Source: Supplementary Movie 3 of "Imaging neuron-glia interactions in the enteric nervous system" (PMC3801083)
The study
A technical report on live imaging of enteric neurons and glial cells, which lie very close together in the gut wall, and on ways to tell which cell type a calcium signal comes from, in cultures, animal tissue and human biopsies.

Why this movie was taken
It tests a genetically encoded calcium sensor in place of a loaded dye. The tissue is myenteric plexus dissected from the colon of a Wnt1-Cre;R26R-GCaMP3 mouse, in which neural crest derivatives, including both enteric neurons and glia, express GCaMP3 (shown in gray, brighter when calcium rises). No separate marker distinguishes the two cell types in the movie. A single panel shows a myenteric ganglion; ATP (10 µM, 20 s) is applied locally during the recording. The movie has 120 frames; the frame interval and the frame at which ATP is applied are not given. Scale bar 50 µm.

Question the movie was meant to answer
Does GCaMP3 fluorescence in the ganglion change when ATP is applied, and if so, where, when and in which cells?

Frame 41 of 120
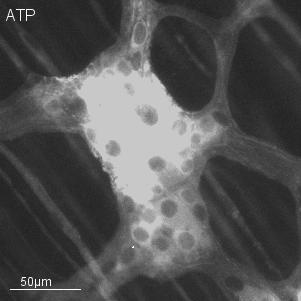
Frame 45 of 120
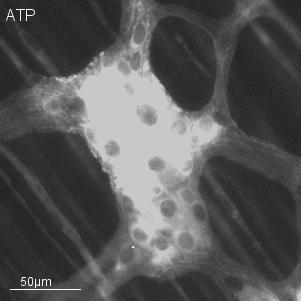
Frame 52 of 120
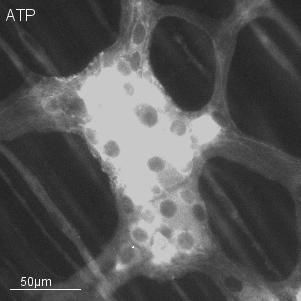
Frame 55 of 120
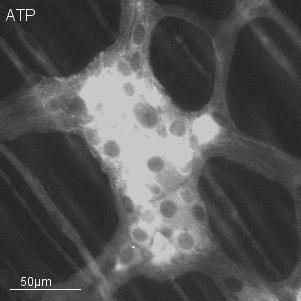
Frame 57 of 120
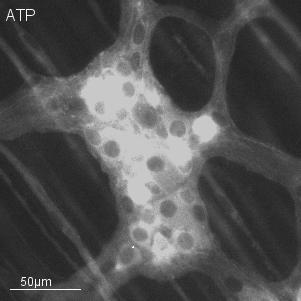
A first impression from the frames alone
One cell responds late and slowly, then clips uniformly while its connective stays near rest. Seen: the cell is a faint ring at rest, is only beginning to rise at 41, climbs over several frames and is clipped by about 48-52, whereas the sheet filled within about two frames. It stays clipped past frame 61 and is back at its earlier brightness by about frame 111. The darker small neighbour beside it and the connective beyond change little. Inference: this could be a neuron driven by synaptic or glial signals downstream of the first response, a cell with a slow receptor pathway, or simply a cell reached late by ATP. Cells on the same flank responded much earlier, which makes pure delivery delay less comfortable.

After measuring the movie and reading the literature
A nerve cell lights up after neighbouring glia
When ATP is applied to a mouse gut ganglion, one edge cell that lacks a glial marker, probably a neuron, brightens about 3 seconds after a glial cell beside it and outlasts it, but only 2 of 4 such long-lasting cells lag their glia, the cause is untested, and neurons following glia by 1-2 seconds are already published for the related molecule ADP.

The tests that would settle the cause (P2 and connexin-43 blockers, TTX, a moved pipette, HuC/D staining) cannot be run on this movie. What follows concerns one cell in one ATP application.

Local ATP lights the glial sheet of this colonic myenteric ganglion within about two frames of frame 32. A cell at the right flank responds later and longer: from 125 grey levels it reaches 158 at frame 40, is clipped from 46 to 63 and loses half its response at 71, when the sheet has half-decayed by 58. A frame is about half a second.

The first description needs correcting. The angular cell is two overlapping structures. A wedge around a small dark nucleus below the soma is steepest at frames 39-42 and fades by about 60; the soma is steepest at 45-48 and stays lit to 73-75. This survives changes of smoothing and subtraction of glare. The neighbour said to stay quiet doubles in brightness; only the upper-right one stays low. Clipping explains the uniform fill.

The paper's figure nearly settles identity. In Fig 5E the soma has no Sox10 nucleus and lies between two Sox10-positive nuclei. In Fig 5C and Movie 2 it does not respond to electrical stimulation of a connective beyond scattered light. Fig 5D shows it as an unmarked ATP responder. No ATP timing is given in the passages read.

So a probable neuron follows one of its two glial neighbours by about 3 s. It is not a rule. Four Sox10-negative somata outlast the sheet, and only two of four lag their nearest responding glia; the other two rise at the same time or earlier. The target's closer glial neighbour barely responds. Its lower rim, and a simple threshold, also give no lag.

Direct ATP on a slower neuronal pathway (about 40%) therefore fits slightly better than glial drive (about 30%). Late delivery may explain why the whole flank trails the sheet, though the step follows cell territories. Synaptic drive is weakened, not excluded, by the electrical silence.

The kind of event is already in print: in mouse myenteric ganglia, ADP-evoked glial responses are followed 1-2 s later by 38% of neurons. What remains new is one cell seen with its glial neighbour, Sox10 label and electrical test. Unsaturated data with blockers would decide.

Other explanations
1. Glia-driven recruitment of this neuron, about 30%. For: order and adjacency, silence to electrical stimulation, and published neuronal recruitment 1-2 s after ADP-evoked glial responses. Against: 2 of 4 comparable somata do not lag their nearest glia; the other flanking glial cell barely responds; no blocker.
2. Late delivery of ATP to this edge, about 15% as sole cause. For: right flank, left connective base and lower end are all late (f37-48). Against: the jump from f35 to f40-42 is over a few pixels and follows cell territories, and soma and wedge at the same place still differ by 4-6 frames. Distance-to-onset scatter does not exclude it. It, or a glia-to-glia wave, plausibly explains the first 3 s (flank v sheet).
3. Synaptic drive, about 10%. For: delay. Against: no response to stimulation of a connective, which tests only those inputs.
4. Glare, out-of-focus glia, drift or clipping as the whole story, or the cell being glial, about 5% together. Against: at f62 the soma is bright with its own outline after the wedge has faded; timing survives veil subtraction; no Sox10 nucleus.

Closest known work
PMC8843750 (opened, passages), nearest: focal ADP on mouse myenteric plexus evokes glial Ca2+ responses 'accompanied by a delayed phase of neuronal recruitment' offset by about 1-2 s, activating 38% of neurons. Same: purine, glia first, subset of neurons second, seconds scale. Differs: ADP rather than ATP, population figures. Left as new: only the view of one soma with its Sox10 and electrical-stimulation data, lagging one glial neighbour by about 3 s.
PMC12478476 (opened, passages): review; glial P2Y1 Ca2+ leads to ATP release through connexin-43 hemichannels. Mechanism, not this timing.
PMC5403822 (opened, passages): submucosal plexus; delayed glial responses after neurons, slow VIP-evoked neuronal responses (mean latency 7 s). Other ligand, mostly opposite order.
PMC4639702 (opened, passages): glial Ca2+ described as prolonged relative to neurons; no matching ATP timing found. Here 4 somata outlast the glia.

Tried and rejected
First ROI run used contact-sheet coordinates (wrong places); its ROI traces were discarded and redone. A general 'glia first, neurons second' rule was tested on 4 long-lasting Sox10-negative somata and rejected: 2 of 4. The soma at (148,215) gave conflicting timing (steepest 45, half-rise 37) and is not long-lasting (f58), so it is not counted as a lag. Distance-to-onset did not separate delivery from other causes, and a simple threshold tied soma and surround at f41. The upper-left patch was first counted as a soma; it lies on a Sox10+ nucleus and was dropped. Whole-frame drift correction was unreliable during the response and was used only for local maps. Sox10 registration is by panel scaling and matching dark nuclei, by eye.

